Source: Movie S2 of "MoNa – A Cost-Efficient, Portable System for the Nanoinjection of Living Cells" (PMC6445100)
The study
The authors build a portable system that brings a glass nanopipette (tip about 100 nm) to a single living cultured cell, using the ion current through the tip as position feedback, and drives dye molecules out of it with a voltage. They test it on living human cells.

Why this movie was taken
It is a test injection into one living human osteosarcoma (U2OS) cell among others. The pipette holds Mito Tracker Deep Red, a cell-permeant mitochondrial dye, at 1 mM in DMSO; 2.5 V is applied after the approach and injection continues during filming. Cells are in PBS. Single panel, wide-field fluorescence in grey (647 nm excitation, low illumination, EMCCD camera); brighter means more dye signal. The stated temporal resolution is 120 ms. The printed clock runs from 02:25 to 34:45, apparently minutes:seconds. No scale bar is shown, and no label marks the pipette or any structure.

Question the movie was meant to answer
Where does the dye signal appear during injection, and how do its brightness, pattern and position change over time?

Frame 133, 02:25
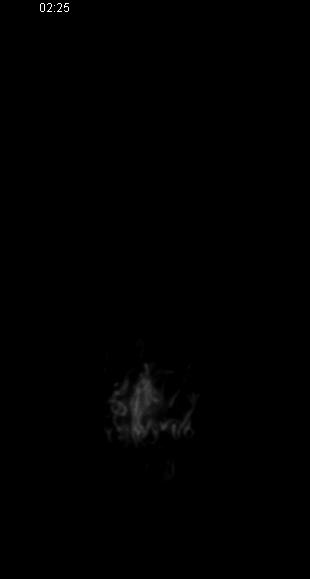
A single U2OS cell is taking up MitoTracker Deep Red into its mitochondria, which in these cells typically form a branching, mobile network of tubules that is densest around the nucleus. Respiration keeps the mitochondrial matrix strongly negative, so this lipophilic cation should leave the cytosol and concentrate there, where its thiol-reactive group helps retain it. The positive voltage probably drives the cationic dye out of the nanopipette. The movie tests whether dye delivered at one point reaches the mitochondria throughout the cell, and whether it stays there: because the dye crosses membranes, it could also leak out and stain neighbours.

The cell starts dark, and within about ten seconds dye appears as one small spot, which probably lies at or near the pipette tip, although the tip itself is not resolved. The spot grows into a hazy patch by 00:35, and from about 01:10 the mitochondria around it emerge as threads, short rods and a small loop. By 02:25 the labelled zone reaches more than three times as far from the spot as it did at 00:35. Mitochondria beside the spot have by then become brighter than the spot itself, so dye is spreading outward and being captured, rather than a fixed pattern simply brightening. The darker area beside the brightest cluster, bordered by labelled tubules, may be the nucleus, though unlabelled cytoplasm would look the same. The cell's edges and any neighbours remain essentially undetectable. Organelle-specific staining suggests that these mitochondria are polarised.

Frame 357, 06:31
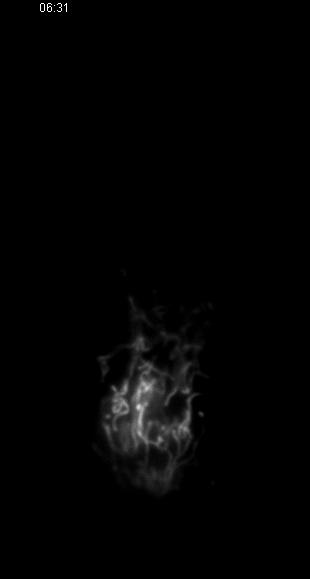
The cell's mitochondria keep accumulating dye, and detectable labelling spreads outward from the first patch. Tubules already stained brighten steadily, while fainter ones appear beyond them toward both ends of the cell, reaching farther toward one end as thin, sparse threads. A small free molecule should cross a cell in seconds, so this minutes-long spread probably reflects capture: mitochondria near the source take up much of the dye, leaving less for distant ones. Slow delivery, with thin peripheral tubules crossing the detection threshold late, could look similar.

The hazy cluster now resolves into distinct tubules, favouring crowded mitochondria over free dye. The dark area beside it stays dim as labelled tubules increasingly frame it, which strengthens its reading as the nucleus.

The looped mitochondrion persists while other tubules bend and shift, and long threads remain, so there is no sign of widespread fragmentation or dye loss through depolarisation. No neighbouring cell is detectably stained; any leakage is still below detection.

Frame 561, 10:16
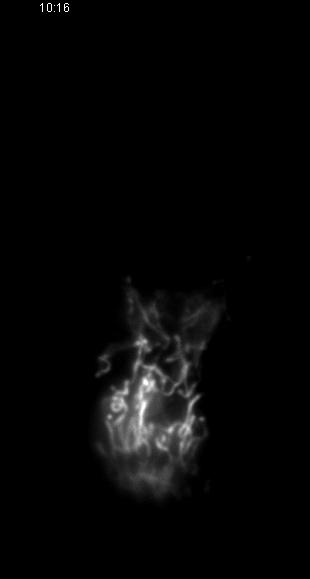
The cell's mitochondria are still gaining dye with no sign of a plateau, so supply still exceeds loss and the organelles probably remain polarised. Tubules beside the presumed nucleus stay brightest, while the far end fills in gradually: its sparse threads become a fan of faint strands within a haze. The persistent gradient fits capture near the source, although thinner, sparser or out-of-focus peripheral mitochondria would also look dimmer. The haze at both ends could be blurred mitochondria or some dye in the cytosol and other membranes; wide-field imaging cannot separate them.

The network is also remodelling. A tubule that reached into the dark area withdraws early, and others gather into a curved strand along its border, probably moved by microtubule motors or tethered to moving ER. Crossings could mimic fusion, so I would not claim it. The loop and long tubules persist, arguing against severe injection damage. A few faint specks lie beyond the main network, but no neighbour shows a recognisable stained network.

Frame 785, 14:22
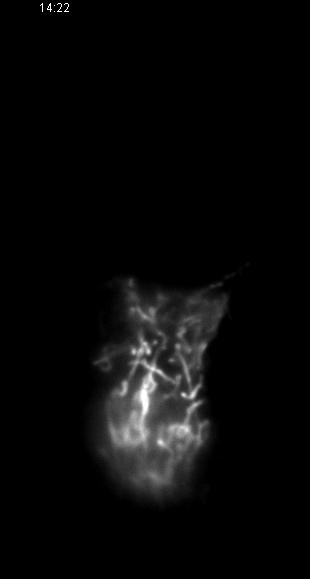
The cell keeps loading, but dye is no longer confined to sharply defined mitochondria. Haze thickens beside and over the presumed nucleus, and the far end now shows a concave margin with a thin, beaded process extending beyond it. A speck already marked its outer end, so the process was probably already there and is becoming stained, rather than growing. Its beads shift along it, and the outermost one moves out and back, so they are probably small mitochondria being carried inside a thin arm of the cell; dye in the membrane of a retraction fibre should not behave this way.

In the crowded half, the loop blurs and disappears by about 12:19 and neighbouring tubules lose definition, while those toward the far end stay crisp. This argues against a uniform focus shift: that part of the cell may be thickening or rounding, or its mitochondria may be releasing some dye. The loop therefore no longer supports an absence of injury.

The network also rearranges: the curved strand gives way to straighter rods, a marginal hook curls into a ring, and dots appear among the tubules. Limited fission is possible, but bright, long mitochondria persist, so wholesale depolarisation is unlikely.

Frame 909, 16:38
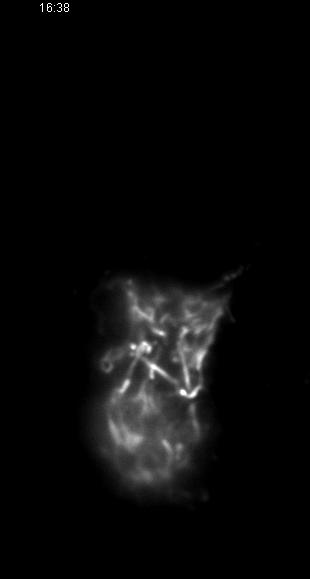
The cell's most strongly labelled mitochondria are no longer in its crowded half; the brightest are now the straight rods and dots across its middle. The thick tubule beside the presumed nucleus abruptly loses definition between 14:44 and 15:06, leaving haze and thinner strands, and neighbouring tubules then blur or dim. Rods close by stay sharp and a strand along the far half's margin brightens, so this is not uniform bleaching or a whole-field focus shift. Mitochondria there have probably moved out of focus as that part rounds or thickens; local depolarisation with dye release would also fit, and total dye per mitochondrion cannot be read here.

A tubule extends into the dark area by 15:06, persists past 16:00, then disappears from view. It could pass above or below a nucleus, but my nuclear identification is now less secure.

The middle rods keep their arrangement while the marginal ring persists, so damage, if any, is regional. No neighbour shows a stained network.

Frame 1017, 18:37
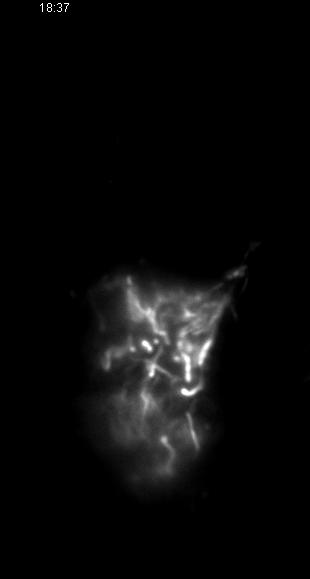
The cell's mitochondria are shifting from long rods toward shorter, thicker pieces, so the middle of the cell no longer keeps its arrangement. The diagonal rod thins by 17:00. By 17:36 the rod that met the bright hook is shorter and thicker, with a gap between them, and clustered dots stand apart. Another rod fades except for its end, which is lost by 18:20. Fission or swelling under injection stress, from DMSO, heavy dye load or calcium entry, would fit, but tubules sliding or tilting out of focus could mimic breakage. Such stress is plausible: in U2OS cells, five minutes with a dye-free nanopipette at only 1 V halved survival a day later (PMC5264641).

Net loading has paused, while signal shifts from one half of the cell to the other. In the crowded half, thick tubules fade and the haze declines too, cutting its signal by more than a quarter, but the far half gains about 40% and the cell's total changes by only 1 or 2%. Bleaching or leakage from the whole cell is therefore not the main cause. Mitochondria or released dye may be moving toward the far half, or the cell may be tilting through the focal plane. A thin rod sharpens in the crowded half by 17:58, so some mitochondria are certainly changing depth or position.

The hook and marginal strand stay bright, arguing against cell-wide depolarisation. More of the outer process becomes stained; no neighbour shows a labelled network.

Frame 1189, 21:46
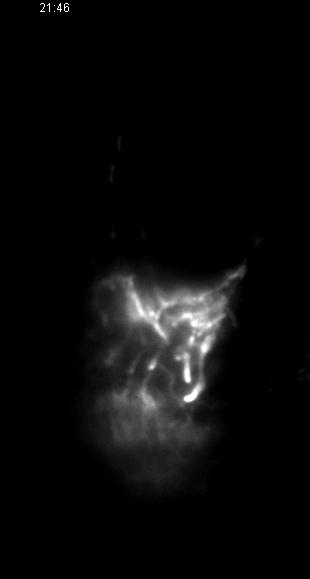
The cell's far half is now its best-labelled region: the long diagonal tubule and strands along the concave margin brighten and sharpen, so mitochondria there are still gaining dye, probably while polarised, or have moved into focus. The crowded half ends as haze. A thin rod there brightens by 19:08, stays crisp until 20:45 and is gone by 21:16.

Across the middle, a strand likewise brightens by 19:08 and fades by 20:14, and the paired dots vanish by 20:45. Such transient reappearance favours mitochondria crossing the focal plane over steady dye loss, and weakens the earlier reading of fading rods as fission or injury. The hook nearly meets the neighbouring rod, then separates again; no fusion need be invoked.

Beyond the cell, short threads gradually brighten in almost fixed places, with faint specks on another side. They could be mitochondria in neighbours taking up dye that leaked from the cell or pipette, though stained cell fragments or fibres remain possible.

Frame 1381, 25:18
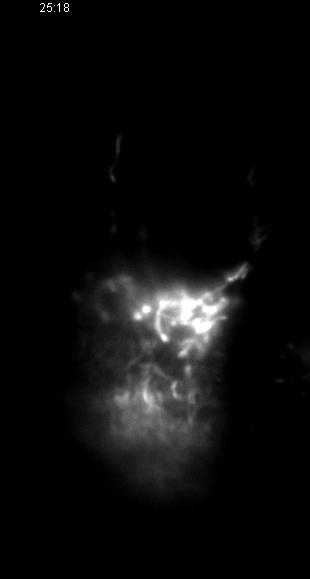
The injected cell's bright mitochondria are becoming confined to its far half, because those across the middle lose their signal. The straight rod fades where it lies between 22:57 and 23:32. The shortened hook, joined by a thin strand to a marginal rod, then dims together with that rod between 24:12 and 24:38. Neither shifts as it fades, which argues against their being pulled into the far cluster, and the hook's lost light does not reappear in a ring around it, as simple defocus would predict. Depolarisation with dye release is therefore the better explanation, though a change of depth is not excluded. Their joint failure would fit one continuous mitochondrion losing its potential as a unit. The far cluster brightens into dense clumps over the same period, though its total rises only slightly in those seconds, so recapture of released dye there is possible but not shown.

The long diagonal tubule beads and loses its upper stretch from 22:22. By 24:07 it has left two round bodies apart from a curved rod, and these persist. This is stronger evidence for fission and rounding, perhaps from injection stress, than the earlier transient dots. Thin tubules still cross the middle, so the network is not wholly fragmented.

Outside, the separate threads now nearly join into one wavy strand, and fainter patches emerge elsewhere, making dye leakage into neighbours more likely, though unproven.

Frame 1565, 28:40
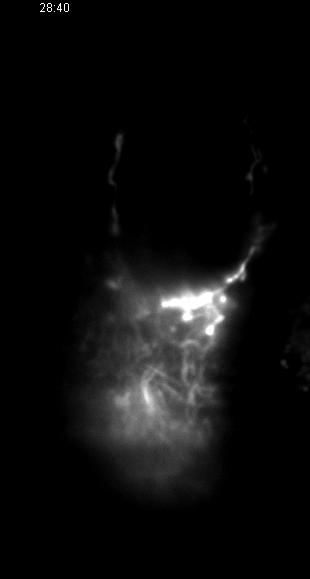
The injected cell's brightest mitochondria are compacting into a thick band along the concave margin, while those bordering it drop out. The two round bodies draw together by 26:24, then dim one after the other without moving and are gone by 27:34. The curved rod keeps its shape and brightness until about 28:22, then dims along its whole length and vanishes by 28:40, while rounded pieces below the band stay bright. Its outline does not shift, so it was not pulled into the band; dye loss on depolarising fits better, although it could have left focus. Saturated signal hides whether mitochondria in the band fused or merely piled up.

Fine, branched tubules still cross the middle and become clearer, so rounding and loss remain regional.

The process at one corner of the margin keeps brightening, and threads beyond both corners lengthen roughly in line with them. This corrects my earlier leaning: these threads may be mitochondria in the injected cell's own thin arms rather than in neighbours. The separate granular patch beside the cell, gradually brightening, is now the better candidate for a neighbour stained by leaked dye.

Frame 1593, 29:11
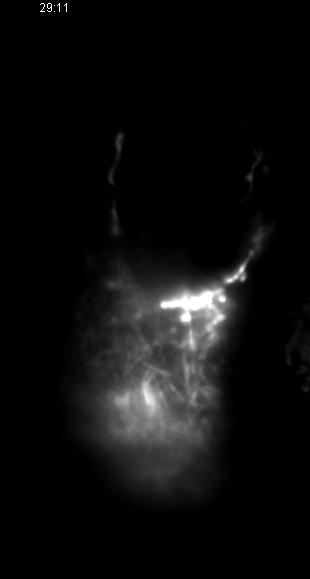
The injected cell's mitochondria are still being moved actively: a thin, bright tubule now runs from a rounded piece below the marginal band toward the middle of the cell. It is absent at 28:53 and faint at 28:58, when it links that piece to the crown of a dimmer, arched tubule. By 29:02 the crown has become a bright knot, and by 29:11 the bright tip has pushed a little beyond it. In other cells, the kinesin KIF5B pulls such thin tubules out of mitochondria along microtubules (PMC7478960). That is the likeliest explanation here, although a tubule swinging into focus could look the same. The band can therefore send material outward, so my picture of one-way compaction was too simple.

The arch's shoulders fade after the tip meets its crown, so the arch may have been drawn into line, or the two tubules may have joined. The dim tubules beyond do not clearly brighten, so there is no sign that contents have mixed through the network by fusion.

Beside it, the rounded end of a hooked mitochondrion shrinks and draws back between 28:44 and 28:53, leaving a short rod. Such reshaping suggests that rounding is not always permanent and that motor transport persists locally. The outer arms and the possible neighbour change little.

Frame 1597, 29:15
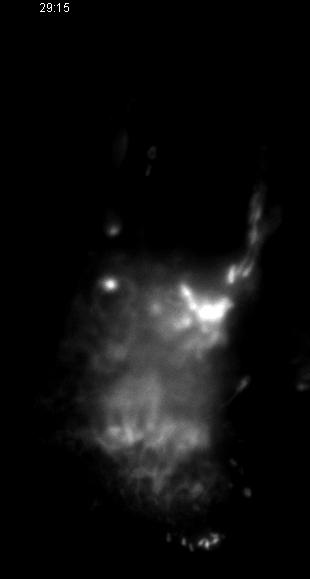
The cell almost certainly did not reorganise this much in four seconds; mitochondria usually move no more than about a micrometre per second. Every region changes at once, so a focal jump, perhaps with an unrecorded pause, is the likeliest cause, and I would not infer fusion or swelling from the altered shapes.

The new view still tells us something about the cell. Mitochondria in its crowded half reappear as a bright, irregular cluster with a fine meshwork toward that end, while the middle tubules blur. Many there had therefore kept dye outside the focal plane, which weakens my earlier suggestion of regional dye loss.

The marginal band is now a compact mass with an oblique arm, and a bright round body lies near the opposite corner. Focus alone may not explain these, so real movement, retraction or rounding during a hidden gap is possible. New short granules beyond the crowded end could be mitochondria in thin cell edges or a neighbour, or stained debris.

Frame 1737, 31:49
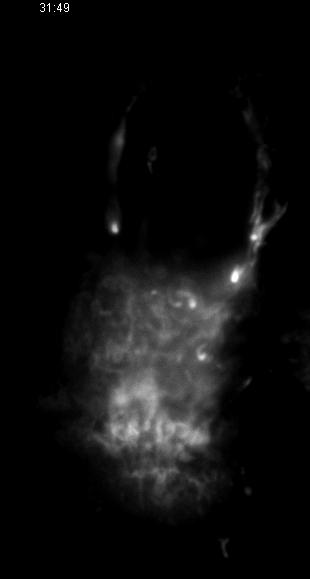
The injected cell's most heavily loaded mitochondria come apart and lose their signal one by one, while the dimmer network around them persists. The compact mass at the concave margin resolves by 30:30 into a rod and two rounded bodies, so it was probably several crowded mitochondria, although fission could contribute. The round body near the opposite corner is lost between 30:08 and 30:30. The two rounded bodies go between 30:56 and 31:23, a separate oval one by 31:45, and the rod shrinks to a faint hook by 31:49.

The rounded bodies fade where they lie, over roughly 20 seconds, while fine tubules beside them stay sharp. Their light falls without spreading around them, so departure from focus is unlikely and depolarisation or membrane rupture with dye release fits best. Such rapid loss implies that much of their dye was not covalently held. The far half loses about a fifth of its signal between 30:00 and 31:49 while the rest of the cell gains about 9% and the total holds, so dimmer mitochondria may be recapturing released dye. Heavy load and light could both be to blame: elsewhere this dye stops respiration near 500 nM (PMC8361836) and kills strongly illuminated cells (PMC8161535).

A small ring-shaped mitochondrion emerges nearby and persists. Both outer arms become more fully labelled, and one shows a clear branch, so dye retention continues there. The granules beyond the crowded end dwindle to a faint forked thread.

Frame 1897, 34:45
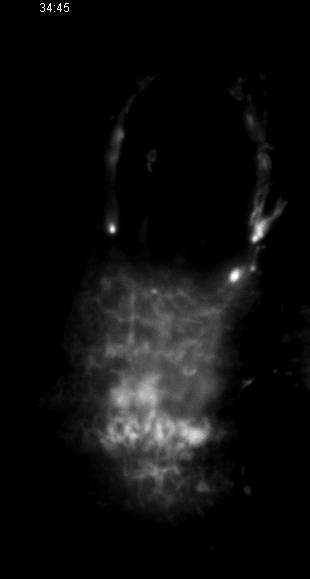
The last very bright mitochondria in the middle of the injected cell lose their prominence, leaving a dim network there. The hooked one near the concave margin rounds up by 32:20, stays bright to 32:46, then fades in place within about 15 seconds and is gone by 33:17, again fitting sudden dye release. The ring-shaped one behaves differently: it opens into a hook, lengthens as its stem brightens by 32:46, then becomes a dimmer, beaded strand by 33:17 and merges into the background. Its contents may have spread along a connected tubule, perhaps after fusion, so dye loss need not explain every disappearance.

The cell's total signal has stopped rising and slips by about 2%, so supply no longer exceeds loss and bleaching. Fine tubules across the middle and the brighter crowded cluster persist, so most mitochondria retain dye, although this retentive MitoTracker cannot prove they remain polarised. Both outer arms still fill in, one by more than half, and compact bright bodies near their bases survive, so heavy staining alone does not doom a structure. Outside, the forked thread fades while the possible neighbour's patch stays faint; staining after half an hour remains largely confined to one cell.

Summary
MitoTracker Deep Red is a lipophilic cation: polarised mitochondria draw it in, and its reactive group helps retain it. Dye entered one dark U2OS cell at a single spot within about ten seconds, and by 02:25 it had labelled a local patch of mitochondria. By 14:22 tubules throughout most of the visible cell were labelled, spreading over minutes as expected if mitochondria near the source capture dye first, although a display threshold could exaggerate the delay. Net loading then paused from about 15:40 to 17:40, while the crowded half blurred and dimmed and the far half gained a similar amount. By 21:46 the far half held the sharpest, brightest tubules. Mitochondria there bent, beaded and piled into a band along the concave margin by 28:40, while several bordering it faded in place; a thin tubule extended from below the band at about 29:00. At 29:15 everything changed within four seconds with the cell's total signal nearly conserved, probably a focal jump, so comparisons of structure across it are weak. From 30:08 the brightest bodies were lost one by one, and net loading ended. By 34:45 a dimmer meshwork, a brighter crowded cluster and two labelled outer arms remained.

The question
Signal appears first as one small spot beside the presumed nucleus, becomes a patch of thread-like mitochondria (02:25), spreads through the cell and brightens (14:22), becomes concentrated at the concave margin (21:46 to 29:11), then gives way to a dimmer, more even far half with stained arms (34:45). Total signal rises until about 29:15, apart from the pause, then holds and slips slightly. Most signal stays in one cell region, although faint outside patches suggest limited leakage or neighbour staining; in other cells this dye passes to neighbours without moving mitochondria (PMC13030966). The first spot probably marks the delivery point, but the frames do not show the pipette tip, cell outlines or an uninjected control, so entry into the cytosol rather than release at its surface is unproven. Focus changes, saturation and bleaching prevent brightness from measuring the delivered dose. Mitochondrial identity rests on shape and the dye's known behaviour.

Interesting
1. The brightest mitochondria disappeared singly between 30:08 and 33:17 while fine tubules nearby stayed sharp. Those followed closely faded in place over 15 to 20 seconds without their light spreading, as the far half dimmed and the rest of the cell brightened. Heavy dye load and light may have depolarised or ruptured them, with dimmer mitochondria recapturing some dye. Confidence is moderate for dye release, low for its cause. Z-stacks with a matrix-targeted fluorescent protein and a reversible potential dye such as TMRM, at varied dye and light doses, would test this.

2. Mitochondria massed at the concave margin, then a thin tubule emerged at about 29:00 and met a dimmer arched one. This suggests local gathering and motor-driven outward pulling, but the hook and curved rod that vanished beside the mass faded without moving into it. Confidence is moderate that the tubule extended, low for how the mass formed. Microtubule labelling, with nocodazole or kinesin inhibition, would help.

3. Two arms beyond the cell filled in late, with gaps near the cell body even at 34:45, and kept gaining dye after the cell's total had stopped rising. They may be the cell's own processes, with mitochondria reached last, or neighbours stained by leaked dye; shifting beads in one arm's base favour mitochondria inside a thin process. Confidence is low. A membrane label and a co-injected impermeant tracer would show continuity; releasing dye outside the cell would measure leakage staining.

